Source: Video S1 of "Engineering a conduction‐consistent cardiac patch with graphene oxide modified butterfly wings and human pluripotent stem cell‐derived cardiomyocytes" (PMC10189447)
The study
The authors turn human induced pluripotent stem cells (hiPSCs, from newborn foreskin cells) into cardiac progenitors and cardiomyocytes. They later seed these on butterfly wings coated with the hydrogel GelMA, with or without graphene oxide, and test how the surface affects the cells.

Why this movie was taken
It belongs to the check of the differentiation method in ordinary culture plates, before cells are put on wings. The hiPSCs were treated with CHIR99021 and then IWP-2 in RPMI/B27 without insulin, and moved to medium with complete B27 on day 7. The movie shows the culture on about day 10 of differentiation. It is a single greyscale panel that looks like transmitted light (the paper does not state the imaging mode for this movie). No fluorescent marker, drug or electrical pacing is mentioned for it. No clock or scale bar is visible in the frames supplied; frame interval, playback speed and magnification are not stated.

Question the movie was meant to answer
At this stage of differentiation, do the cells show any movement of their own, and if so, where in the field and with what timing?

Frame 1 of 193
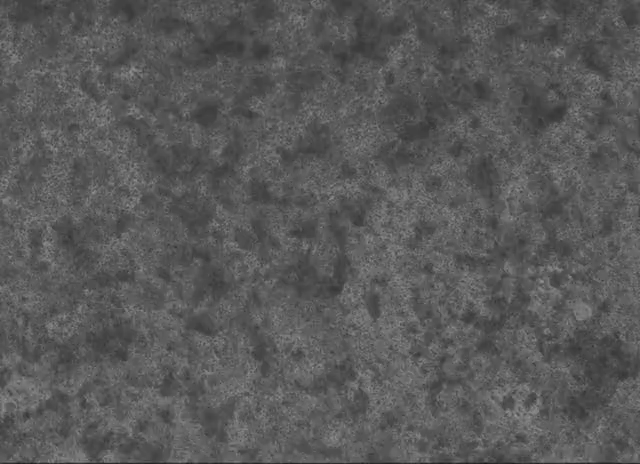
The culture is a dense, continuous sheet of cells derived from hiPSCs, about ten days after CHIR99021 switched on Wnt signalling to push them toward mesoderm and IWP-2 then blocked Wnt secretion to steer that mesoderm toward the heart. Cells cover the whole field without open gaps. Darker patches and short strands are scattered through a finely granular layer, probably places where cells are piled up or more compacted, since contrast in an apparently transmitted-light view comes from thickness and refraction. Nothing here marks cell identity, so cardiomyocytes cannot be told from progenitors or non-cardiac cells.

In other hiPSC cultures treated this way, beating often starts around days 7 to 12. Immature cardiomyocytes depolarise spontaneously, calcium enters and is released from internal stores, and myosin pulls on actin in young sarcomeres. Gap junctions pass the depolarisation on, so coupled cells shorten together and tug passive neighbours along. With no pacing mentioned, repeated local shortening and recoil would point to such an intrinsic rhythm, whereas uniform sliding of the field would suggest stage drift.

A single frame cannot show whether the sheet is resting or contracting; it serves as the reference position for the dark patches and strands.

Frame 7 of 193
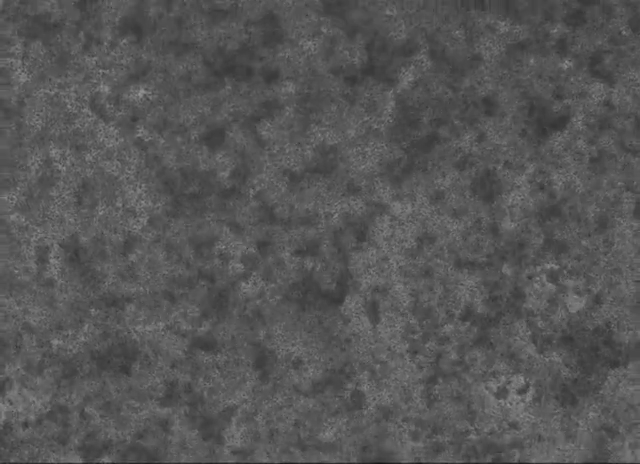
The cell sheet is contracting. Tissue from the upper left through the centre is carried down and slightly across by roughly 3 to 4% of the field width, while only the lower-right corner moves the opposite way. Opposite movements bring these regions closer together and cannot come from simple stage drift. They fit contraction by coupled cardiomyocytes, with myosin shortening young sarcomeres and cell junctions pulling the surrounding layer along.

The place that moves is not the place that shortens. Patches in the centre, lower left and lower right draw together, so the tissue there loses roughly a twelfth to a seventh of its area. The upper-left patches travel far yet keep their spacing almost unchanged. That corner is either passive and dragged along, or had already shortened before the movie began; one approach cannot say which.

The movement arrives in two jumps with identical images between them, so the video repeats images and the jumps say little about speed. No return is visible yet. Recoil and repetition would establish a beat; one shortening without them could still be slow tension or a mechanical disturbance.

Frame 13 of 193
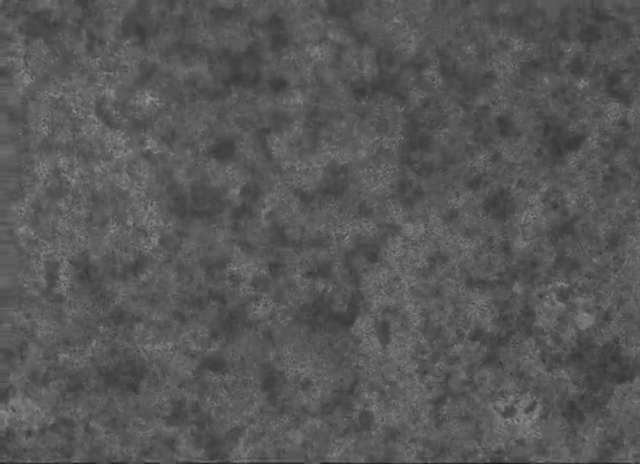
The contraction is now being released at one end while it holds at the other. Upper-left and upper-central patches spread apart and regain about a tenth of their area, whereas the centre, the far left and the lower right stay fully shortened. That fits cardiomyocytes in the upper left relaxing first, probably as calcium is cleared and stretched cytoskeleton and junctions recoil, while cells toward the lower right remain active.

This explains why nearly every patch is carried down and to the right. As the upper left lengthens, the still-shortened tissue shifts toward the lower right, by nearly 4% of the field width at the centre but hardly at all at the upper-left corner. Lower-right patches have reversed their earlier direction, so the two ends are separating again, but this reversal does not mean the lower right has relaxed. Bulk movement of the dish could add to the shared part, though it cannot produce the gradient or the change in spacing.

Most displacement is finished by frame 11, and by frame 13 the upper-left corner has begun to turn back. One approach and partial separation resembles a beat, but rhythm still needs a repeat.

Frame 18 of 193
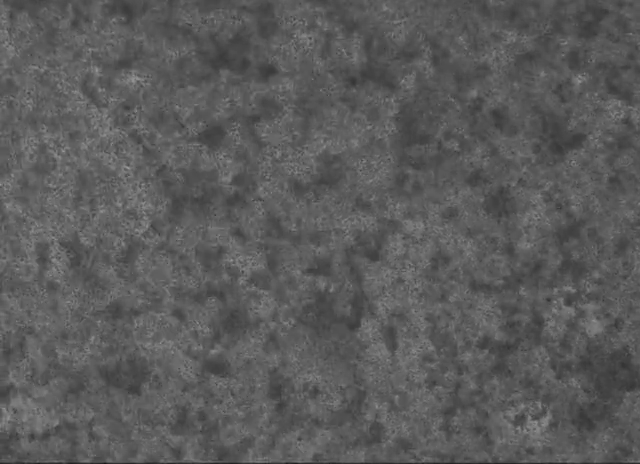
Relaxation is now spreading through the rest of the sheet, as expected if coupled cardiomyocytes are letting strained neighbours recoil. Patches on the left, in the centre and at the lower left move apart and regain much of the area they had lost; the upper left is already fully spread, and the lower right is the last to follow. The release therefore passes from upper left to lower right and is not simultaneous.

Upper-left tissue retreats up and to the left by roughly 4 to 5% of the field width, the lower right moves a little further down and to the right, and the centre is displaced much less. This divergence reverses the approach seen by frame 7, and bulk drift alone cannot produce it. The sheet is almost still through frame 15, then moves in steps at frames 16 and 18; near-identical frames between steps suggest repeated video images, so the steps need not be biological pauses.

Beneath this, calcium is probably being pumped back into stores and out of the cells, freeing cross-bridges so that stretched cytoskeleton and junctions recoil. A second shortening is still needed to establish rhythm.

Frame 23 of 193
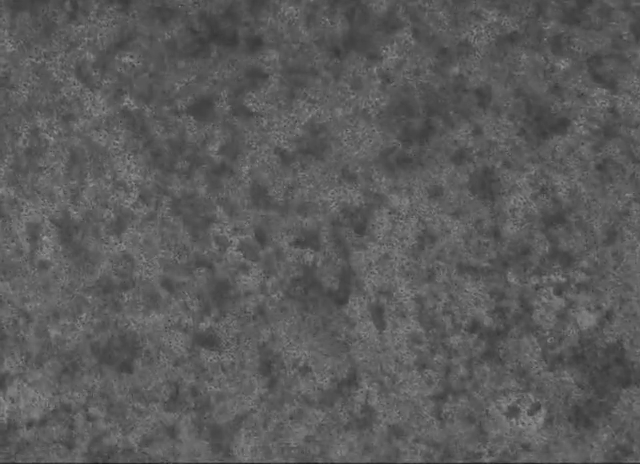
The sheet finishes relaxing and then begins to shorten again. By frame 21 tissue is close to its greatest spread almost everywhere, and the upper-left and lower-right ends are farthest apart. By frame 23 the upper-left corner has reversed, moving down again, and its patches have drawn together by about a tenth in area while the rest of the field is still spread. A second contraction is therefore starting at that corner, or entering from beyond it.

Over the whole interval central and left-hand tissue is carried farthest up and to the left, about 4 to 5% of the field width, and the lower right only about a fifth as far. Between frames 21 and 23 the centre continues upward as the corner comes down. That fits tissue being pulled toward newly contracting cells, together with elastic recoil; bulk motion cannot give opposite directions.

The first region to release is thus also the first to shorten again, which suggests a wave crossing the sheet from upper left to lower right. Only the start of this second contraction is visible, so its rhythm is not yet established.

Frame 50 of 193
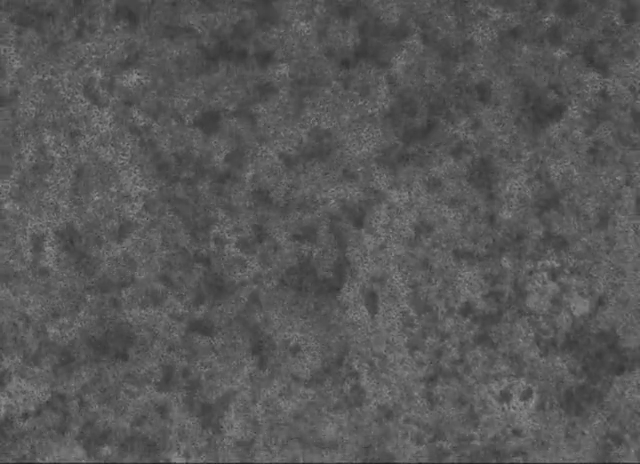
The sheet now repeats its movement, so a spontaneous beat is the best explanation. By frame 25 its patches are back almost where they were at frame 1. Upper-left tissue then moves down and lower-right tissue up, bringing them closest near frame 32. The upper left recoils while the lower right is still descending, and the two are farthest apart near frames 43 to 46. At frame 50 another approach is under way. The cycle is about 23 frames.

Coupled cardiomyocytes are probably firing without pacing, each calcium rise engaging myosin and each calcium removal allowing recoil. The wave also recurs. Upper-left patches are already compact at frame 25, the lower right only by about frame 31; the upper left is spreading by frame 36 while the lower right stays compact. At frame 50 the upper left has shortened and the centre is following, but the lower right is still fully spread. The lower right is thus the late end in both shortening and release, though conduction delay and slow mechanical transmission both remain possible.

The shared shift seen by frame 13 returns at the same phase, so it belongs to the beat. The same patches persist, so the layer deforms reversibly without tearing or rearranging.

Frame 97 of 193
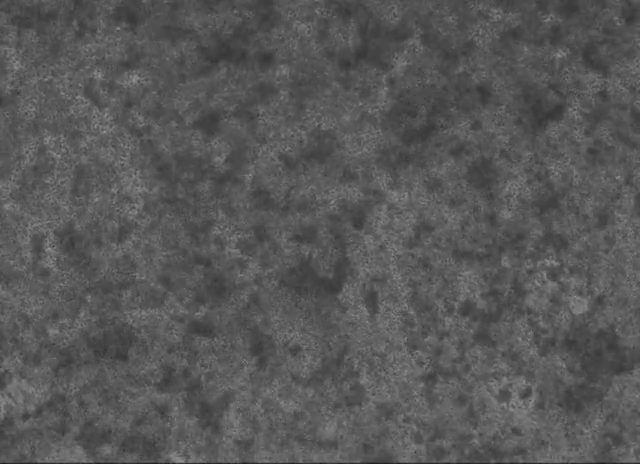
The cardiac sheet keeps beating with little sign of fatigue or drift. Patches in frames 74 and 97 have nearly the same position, giving a cycle of about 23 frames. Frames 50 and 97 also match closely, so two cycles fit between them. That regularity suggests a stable intrinsic pacemaker, probably immature cardiomyocytes with repeating calcium release and reuptake; a rate per minute needs the frame interval.

Upper-left tissue is lowest around frames 78 to 82, the centre around 83 to 86, and the lower right around 87 to 92, after the upper left has recoiled. The lower right thus trails by roughly a third of a cycle. At frame 97 the upper left is again shortened while the lower right is still spread. A spreading activation would give this lag, but so could force transmitted through unevenly stiff, viscous tissue; calcium or voltage imaging would separate them.

The same strands and patches recur, so junctions and adhesions are tolerating this reversible strain.

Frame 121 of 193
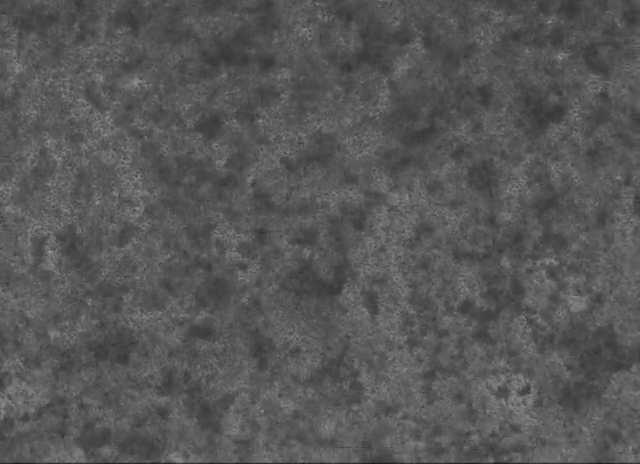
The cardiac sheet completes about one more beat and ends in almost the same state, so its pacemaking and recoil remain steady. Its closest upper-left to lower-right approach, near frame 102, falls three 23-frame cycles after the one near frame 32.

The order also holds: upper-left tissue is lowest around frames 102 to 105, the centre around 107 to 109, and the lower right around 112 to 114, a lag of roughly a third of a cycle. Such a fixed sequence suits one recurring activation route, though fixed mechanical coupling would repeat too.

The two ends separate from about frame 102 to 115 and then close again through 121, at similar speed, because this distance mixes regions that are out of step. Within the upper left the beat is lopsided: the patches spread gradually from about frame 102 to 112, then pack together mostly between 112 and 118. Quick shortening and slower lengthening would fit fast calcium release followed by slower reuptake and cross-bridge detachment, although repeated images keep the timing coarse.

Left of centre, tissue stands out darker and more compact around frames 102 to 109, then becomes diffuse again, possibly from local compression or movement through focus.

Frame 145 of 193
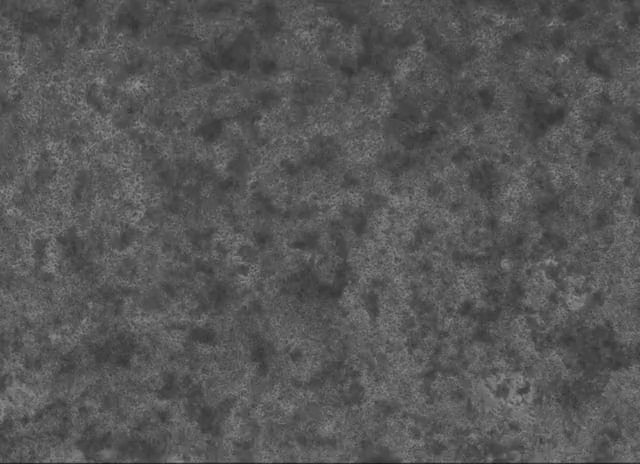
The cardiac sheet makes roughly one further beat and returns to nearly the same shape, so neither its rhythm nor its reach is visibly failing. Frame 145 falls one 23-frame cycle plus about one frame after 121, and the tissue is correspondingly only slightly further into its movement. Upper-left tissue is again lowest near frames 126 to 128, the centre near 131 to 134 and the lower right near 135 to 138, which supports a fixed sequence of activation or force transmission.

The two ends separate from about frame 125 to 137, then close again through 145. The lower right descends early in the separation, and most of the upper left's rise comes later, so the distance between them reflects the lag as much as the speed of shortening or relaxation. Around frame 141 the upper-left patches are already packed together while those at the lower right are fully spread; by 145 the centre has shortened too. The contraction therefore again enters from the upper left.

Tissue left of centre again compacts and darkens around frames 126 to 133, then becomes diffuse. Recurrence at the same phase ties this to the beat, probably as compression by contracting cells or movement through focus.

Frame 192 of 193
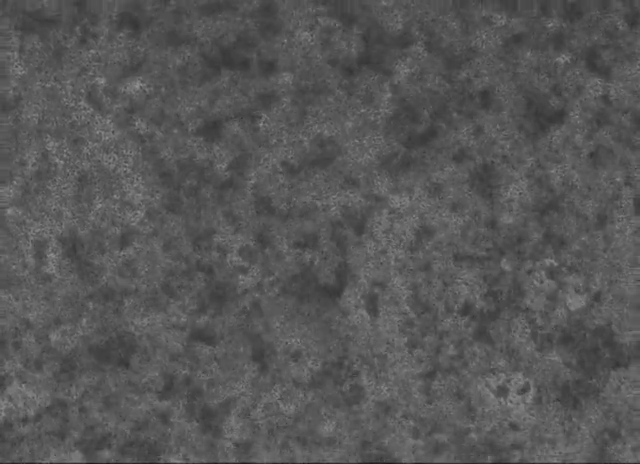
The cardiac sheet is still beating with the same period and reach. Its patches at frame 192 lie almost where they were at 145, two cycles of about 23 frames earlier, so pacemaking and reversible tissue strain look stable to the end. Each beat still shrinks the visible tissue by roughly an eighth of its area, as in the first. Upper-left tissue is again lowest near frames 172 to 176, the centre near 177 to 178, and the lower right near 182 to 184, keeping its lag of roughly a third of a cycle and moving less far.

The upper left rises progressively from about frame 176 to 185 without a long pause. Its local spacing recovers gradually from about frame 172 to 182, then collapses again within about five frames after 182. Shortening is therefore faster than release, as expected if calcium arrives faster than it is removed, although elastic load also shapes the recoil.

Tissue left of centre again darkens near 174 to 178 and then becomes diffuse, at the same phase as before. The whole field therefore moves spontaneously and in sequence, but which cells pace or pull remains unknown without calcium or voltage imaging.

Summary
The hiPSC-derived sheet contracts and recoils repeatedly, as expected of coupled immature cardiomyocytes with an intrinsic rhythm. The first approach of upper-left and lower-right tissue by frame 7, followed by separation through frame 21, cannot be stage drift alone. A second contraction has begun by frame 23. In the kymograph, upper-right tissue returns to its uppermost position near frames 28, 51, 75, 98, 121, 143, 167 and 190. That makes about eight cycles of roughly 23 frames, with no loss of reach: each beat shrinks the visible tissue by about an eighth to a seventh of its area. Shortening crosses the sheet as a wave, reaching the lower right about 7 frames after the upper left, and release follows the same route in about 10 frames. Local shortening is faster than local release. The same patches persist to frame 192, so the strain is reversible.

Beneath this, spontaneous depolarisation probably triggers calcium release and myosin pulls on actin. Calcium removal then lets cross-bridges detach and stretched cells recoil. Gap junctions would share the trigger and adherens junctions the force. None of these molecules is visible here.

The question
Largely answered for movement. The cells clearly move on their own: opposing regional movements by frame 7 rule out simple stage drift, and the repeats at frames 50, 97, 121, 145 and 192 establish rhythm. No pacing is mentioned, so spontaneous beating is the best explanation. Every part of the visible field shortens, by about 12% of its area at the lower right and up to 19% on the left, so the small travel of the lower right does not mean it is inert. Timing is regular at about 23 frames per cycle, with the upper left leading and the lower right trailing by about a third of a cycle. Beats per minute cannot be given without the frame interval. The movie also cannot locate the pacemaker, separate active cells from dragged neighbours, or show what fraction are cardiomyocytes.

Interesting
First, shortening sweeps from upper left to lower right in every beat. A passive sheet of simple elastic tissue should transmit a pull almost at once, so a lag of a third of a cycle with substantial shortening everywhere favours a spreading activation entering from the upper left or beyond. Slow force transmission through viscous, unevenly stiff tissue remains possible. In another hiPSC cardiomyocyte sheet, excitation ran one way while contraction began at several sites (PMC7511828), so motion alone is a poor map of the pacemaker. I am confident of the sequence, less of its cause. Calcium or voltage imaging, before and after blocking myosin, would separate electrical from mechanical delay.

Second, the left and lower-central tissue compacts most, and tissue left of centre darkens at a recurring phase. It could hold more or stronger cardiomyocytes, while the lower right could be better anchored or richer in non-cardiac cells. Confidence is moderate for the gradient, low for cell identity, and focus change could contribute to the darkening. Troponin T and vimentin staining of the same field would test this.

Third, each region stays more than half shortened for roughly 12 to 14 of the 23 frames, leaving a brief relaxed interval. Slow calcium removal in immature cells, or a beat fast relative to relaxation, could explain it; passive loading by neighbours could prolong it. Confidence is moderate, as only about nine distinct images cover each cycle. Faster imaging with simultaneous calcium recording would test it.

